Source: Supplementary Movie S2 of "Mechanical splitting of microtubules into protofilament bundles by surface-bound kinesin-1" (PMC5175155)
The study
The authors use an in vitro gliding assay with purified proteins and no cells. Kinesin-1 motors fixed to casein-coated glass propel microtubules over the surface. They examine how the microtubules hold up during transport, and how motor density, the motor-surface linker and microtubule composition matter.

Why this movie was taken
It is one of several example recordings of microtubules during gliding. The white signal is TRITC-labelled tubulin (normally 20% labelled) in paclitaxel-stabilised microtubules; ATP powers the motors. The motor is probably a truncated kinesin-1 fused to GFP and held by anti-GFP antibodies, although the caption for this movie does not name it; motors are not visible here. Single-panel fluorescence microscopy, 100x objective. The printed clock runs from 00:00 to 01:58, labelled "s" but read here as minutes:seconds, giving about 2 s per frame over 60 frames. Scale bar 5 µm.

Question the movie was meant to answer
How do the microtubules move over the motor-coated surface, and do their shape, length or integrity change during transport?

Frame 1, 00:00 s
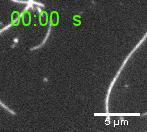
Kinesin-1 motors anchored to the glass hold these microtubules from below and, fuelled by ATP, step along them. Because the motors cannot move, the filament does. Kinesin-1 is known to walk toward the plus end, so a microtubule should glide with its minus end leading. Each microtubule is a hollow tube of tubulin protofilaments, here stabilised by paclitaxel against the usual depolymerisation from its ends. With little spontaneous turnover expected, the experiment can ask whether motor forces alone bend, shorten or damage the lattice.

At the start, the TRITC-tubulin shows several continuous filaments. The longest, over 10 µm within view, follows a smooth, shallow bend without visible gaps. A dimmer microtubule curves to a free end with a radius of roughly 2 µm. Microtubules have a thermal persistence length of millimetres, so thermal bending alone is unlikely to explain such a curve. Motors could hold the body to a curved track laid down by its tip, the lattice could be curved by itself, or a segment could be pinned; one frame cannot choose between these. Its dimness could reflect less labelled tubulin, fewer protofilaments, or a single filament beside bundled ones. Above it, filaments cross or cluster in a bright knot, while the small spots are probably short fragments or tubulin aggregates. A single frame cannot reveal gliding direction, speed or ongoing damage.

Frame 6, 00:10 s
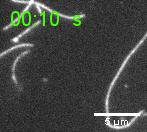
Kinesin-1 is now visibly carrying the microtubules: fronts advance about 0.5 µm/s, in the range known for kinesin-1 gliding at saturating ATP. Both ends of the dim microtubule move together, with no clear change in its roughly 4-5 µm length, so this is transport rather than growth or shrinkage. One filament slides out of view while another, brighter, enters beside the dim one.

Bodies follow their leading tips. The long microtubule's front completes a turn of about 2 µm radius while the body behind keeps its course, as expected if many motors hold it to the path its tip chose. The dim filament shows the same: its tip reverses its turn at about 4-6 s, near the incoming filament and a small moving speck, and the body briefly carries both bends as an S. Thermal tip fluctuation alone probably cannot explain such tight turns, since the paths of gliding microtubules usually have persistence lengths of 0.1-0.5 mm [PMC8866476]; off-axis motor pulling, contact or intrinsic curvature may contribute.

A straight filament appears abruptly beside the bright, stationary spot by 10 s, after faint haze there. It probably landed from solution, though the clock hides its far end. No breakage is visible.

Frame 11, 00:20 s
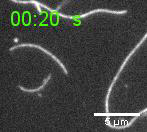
Kinesin-1 keeps driving every traceable filament at about 0.5 µm/s, and steering differs between them. Since its reversal at about 4-6 s, the dim microtubule's tip has kept turning one way until about 18 s, sweeping well over a third of a circle of about 2 µm radius; its front then runs straighter by 20 s. Its brighter neighbour, now fully in view at about 7 µm, bends the opposite way, and the upper filament's tip weaves in both directions, so a common flow cannot explain the turns. Such sustained curling could reflect intrinsic curvature in the dim filament, possibly from an incomplete lattice, since it is also dimmer per length than its neighbour; the early reversal means that a fixed curvature in the plane of the glass is not enough.

The straight filament leaves the bright spot and crosses the upper microtubule without visibly stopping or deflecting it. Another filament withdraws through the knot, which therefore includes crossing tracks, not just a fixed cluster. The dim tip also slides over a faint stationary spot without stalling.

The dim filament stays roughly 4-4.5 µm long. A speck that travelled with it now lies just outside its curve; it could be carried debris or a small fragment. No clear break is visible.

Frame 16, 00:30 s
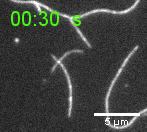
Kinesin-1 carries one microtubule across another without stopping either. The dim filament's tip reaches its brighter neighbour around 22-24 s, looks faint just beyond the crossing, then sharpens by 30 s. Its front was probably lifted over the obstacle, then recaptured by motors beyond. The neighbour holds its course. Both still glide at roughly 0.45-0.5 µm/s, and their lengths stay near 4.3 and 7 µm, so the crossing caused no measurable loss.

After crossing, the dim filament bends the opposite way. This is its second reversal, the first having come before it touched any obstructing track. Fixed in-plane curvature cannot account for that unless the filament rolls about its axis; tip steering by local motors or contact remains an equal alternative.

The speck outside the curve keeps moving independently at about 0.35-0.45 µm/s and meets the bright filament, so it is probably a short motor-driven microtubule fragment. The faint spot behind the dim filament is not fresh shedding: it is a stationary spot that was there from the start, and the filament merely slid over it.

Nearly 4 µm of another filament appears within 2 s, too fast for gliding, so it probably settled from solution.

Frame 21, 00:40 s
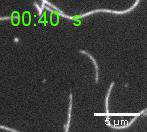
Kinesin-1 has finished driving the dim microtubule across its neighbour: their ends separate by 34 s, and neither breaks. The dim filament stays about 4.3 µm long while it moves nearly a body length, roughly 0.4 µm/s against about 0.48 µm/s for the others. Its tail ends close to where its tip began.

The dim tip keeps turning in its new direction, until the whole filament forms an arc of about 2 µm radius. This nearly mirrors its earlier curve, which intrinsic curvature in a filament that rolled over at the crossing could explain. Repeated off-axis motor pulling remains possible.

The long microtubule's visible part shortens because its tail slides along the curved track at gliding speed; depolymerisation is not needed to explain it. The recently landed straight filament passes across the upper microtubule, its front emerging beyond as its tail withdraws. Both motions fit motors holding each filament along its length. No fragmentation is visible.

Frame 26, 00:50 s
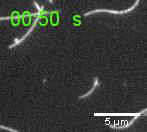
The dim microtubule has apparently lost integrity for the first time. Its tip nearly stalls at 42-44 s while kinesin-1 keeps driving its rear at about 0.4 µm/s, which should compress and buckle the front. A small fork or loop appears there, two strands lie side by side by 46 s, and then the tip moves on; the traceable filament has dropped from about 4.3 to 3 µm. A bright spot stays at the stall site, now overlapping the tail.

The tubulin has not been lost: the total signal of filament plus spot stays within about 10% from 40 to 50 s while the traceable length falls by nearly a third, so depolymerisation does not explain the shortening and some of the lattice must be doubled up. The front may have snagged on a defective motor or debris, then broken or partly split lengthwise, leaving a curled strand behind. A fold carried with the filament is less likely because the spot does not advance, but until the tail clears it, fracture, splitting and folding cannot be separated.

Another microtubule emerges from the upper cluster and passes the older stationary spot at a steady 0.5 µm/s, so contact alone need not cause damage. The long microtubule's receding end still fits its tail sliding away.

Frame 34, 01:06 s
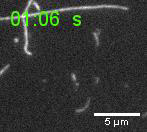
Kinesin-1 transport is now pulling the dim microtubule apart. Its tail clears the stall site by 54-56 s, leaving a faint, ragged remnant there that holds about an eighth of its tubulin, so the earlier loss was a break or split rather than a carried fold. The filament curls to about 1 µm radius, then resolves into two pieces by 60 s, separate by 64 s: a bright, straight rod of about 1 µm and a dimmer, still-curving arc of about 2.2 µm.

A clean crosswise break would fit their summed length, but not the arc's brightness, about 0.6 of the parent's per unit length, nor the nearly equal share of tubulin in two pieces of such different length. The arc is probably a bundle with fewer protofilaments, peeled off as motors pulled the strands along diverging paths; fewer protofilaments would also bend more easily.

A short filament that crossed beneath the cluster's newest long microtubule shows a fork at its leading tip at 64 s; the fork stays in place while the body swings round it and one end advances, possibly another lengthwise split at a snagged tip. That long microtubule, which has replaced the upper one now gone from view, glides intact at about 0.45 µm/s. A descending filament hooks its tip sharply by 66 s, without visible damage.

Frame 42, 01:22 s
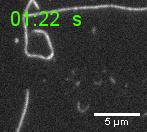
Kinesin-1 is now driving the dim microtubule's arc-shaped fragment round a tight turn. The arc completes one turn of about 0.85 µm radius between 68 and 82 s, at roughly 0.4 µm/s, always curling the same way. Random tip steering would rarely hold so tight a circle, so this favours built-in curvature, as expected for a strand with fewer protofilaments, without proving it; protofilament bundles split from microtubules have been reported to circle on kinesin [PMC5522458].

The bright rod was not a stable product: it bends at 68 s, then gives way by 72 s to faint specks, through further splitting or partial detachment. The brightest speck is still motor-driven, rounding a tight curve of over 1 µm before it stops at about 80 s. The forked filament also separates by 68 s: a piece of about 1 µm glides off while a faint curled remnant stays behind, consistent with the suspected split.

Bending alone does not cause this fragmentation. The hooked filament turns two more corners, some of about 0.5 µm radius, and draws a near-closed loop without breaking; its body retraces each bend, presumably because motors hold it to that track. A newly entering filament glides intact at about 0.45 µm/s.

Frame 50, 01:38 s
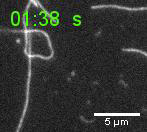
Kinesin-1 now drives the looped microtubule across its own body, and the loop survives. Its tip reaches the older segment at 84 s and lies about 1.6 µm beyond by 88 s, near 0.4 µm/s. The front stays faint, at little more than half the brightness of the loop, and shifts angle slightly, so it was probably lifted out of motor reach and focus while the motors behind kept pushing; a thinned lattice is less certain. The body still retraces the same corners.

The filament entering from below crosses the loop's lower side at 90 s and runs along its inner side at a steady 0.47 µm/s, with no visible damage to either. The long upper microtubule's tail withdraws at about 0.45 µm/s.

The piece released by the forked filament stops at 86-88 s, where it reaches a faint stationary spot, and fades into a small irregular cluster there. Short fragments can therefore be immobilised where a long filament would probably be driven past.

The arc fragment flattens briefly at 88 s and then curls on in the same direction, supporting built-in curvature, though its path widens to roughly 1.1 µm radius and shifts by over 1 µm. A new faint spot stays where it flattened, probably shed tubulin; the scale bar hides part of the arc, so shortening cannot be judged.

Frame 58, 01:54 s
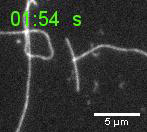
Kinesin-1 transport now frays the tip of a bright, long microtubule. Its tip enters at about 0.45 µm/s, swings sharply aside at 106 s and curls back by 108 s while the body keeps advancing. By 112 s the main filament has gone on in a new direction, leaving a faint curled strand at the turn. The tip probably snagged, and the pushing motors peeled some protofilaments away; a curled fragment already lying there is unlikely, since none was visible. The body that follows keeps its brightness, so only the tip was stripped. This repeats the dim filament's stall, so damage is not confined to dim microtubules.

The tip then reaches a descending microtubule that glides past at 0.5 µm/s, its length steady near 5.8 µm; whether the tip is stopped or lifted is unresolved.

The looped microtubule's outgoing part has regained nearly normal brightness, favouring lifting over a thinned lattice.

The arc fragment meets the spot it shed earlier, stalls and bunches up there at about 106-108 s, then leaves nearly straight on a deflected course. So its built-in curvature, if present, can be overridden by a snag. By 114 s it lies over the remnant left at the dim filament's first stall, which makes its apparent length, about 1.2 µm, unreliable.

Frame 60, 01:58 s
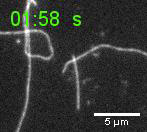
Kinesin-1 carries the bright long microtubule across the descending one, so its tip was not stopped. It advances about 1.9 µm in 4 s, looks faint just beyond the crossing and then regains brightness, as expected if it was lifted over and recaptured by motors. It then bends sharply again without a visible split. The descending filament still glides at 0.5 µm/s and remains about 5.8 µm long.

The faint curled strand stays at the earlier turn while its presumed parent moves on, so the two are no longer joined; this supports peeling there.

The arc fragment glides on at about 0.4 µm/s and curls again, but now in the opposite direction to its earlier circling. The snag therefore did not abolish its bending; either the strand flipped over, turning the same built-in curve to the other side, or motors and contacts steer it. It looks about 1 µm long. The faint spot behind it needs no new shedding, because the remnant of the dim filament's first stall already lay about there.

The looped microtubule keeps its contour. Across the movie, bending and crossing alone are tolerated; visible damage mostly follows stalls or snags, probably where motors load the lattice unevenly.

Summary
Surface-bound kinesin-1 propels microtubules by stepping along them with energy from ATP. The leading tip chooses a direction, and the body follows its track, presumably because many motors hold it there. Most filaments glided at 0.4-0.5 µm/s throughout. From 00:22 to 00:34 the dim microtubule crossed its neighbour with no measurable loss to either.

At 00:42-00:44 the dim filament's tip stalled while motors kept driving its rear, and its traceable length fell from about 4.3 to 3 µm by 00:50, although its total tubulin signal hardly changed. It left a remnant of about an eighth of its tubulin, then separated into a rod and a dimmer arc by 01:00-01:04. The rod broke down into faint specks by 01:12, one of them briefly still gliding. The arc curled on, stalled at its own shed spot near 01:46-01:48, and then curled the other way, about 1 µm long at 01:58. A forked filament parted by 01:08 into a stationary remnant and a gliding piece, which stopped at a stationary spot by 01:28. From about 01:46 to 01:52 a bright filament turned sharply and apparently shed a curled strand from its tip. Another microtubule kept its loop, apparently undamaged, from 01:24 to 01:58.

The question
The movie answers this partly. It clearly shows tip-led gliding, with bodies repeating their tips' bends and filaments crossing one another (00:30, 01:38, 01:58). Shape changes continually, but most filaments show no measurable shortening; apparent length changes often reflect entry or exit from view. Integrity clearly fails in the dim microtubule (00:42-01:12), and probably in two others, both at their leading tips (around 01:04-01:08 and 01:46-01:52). The arc carried only about 0.6 of its parent's brightness per unit length, and arc and rod shared the tubulin almost equally despite their different lengths. This favours lengthwise splitting, but the optics cannot resolve protofilaments, so crosswise breaks remain possible as well. Motor force is the likely cause; without a no-ATP control, light damage or pre-existing defects cannot be excluded.

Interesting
1. The dim filament reversed its curl twice, at about 00:04-00:06 and after the crossing, and its arc fragment circled one way until a snag, then curled the other way. The filament may have rolled over, turning a built-in curve from missing protofilaments to the other side, but steering by contacts would also fit. Confidence is low to moderate. Sparse quantum dots could track rolling, and electron microscopy could count protofilaments.

2. Losses mostly followed snags or sharp tip turns, while tight bends and crossings were tolerated. Uneven loading near a held tip may peel protofilaments more readily than bending breaks the lattice. In another kinesin-1 gliding study, over 95% of breaks followed pinning of the leading tip, and high curvature alone rarely broke microtubules [PMC9719553]. Confidence is moderate, from few events here. Adding sparse inactive, rigor-binding kinesin at known positions, with and without ATP and at matched light dose, would test this.

3. Split products behaved in two ways: the arc, the specks and a short rod still glided, while curled remnants stayed at the snag and several moving pieces later stopped beside stationary spots. Peeled protofilaments may curve out of motor reach, expose the wrong face or stick to the glass. Confidence that the remnants stay is fairly high; the reason is a guess. Imaging motors and tubulin together, or varying the surface blocking, could distinguish these.

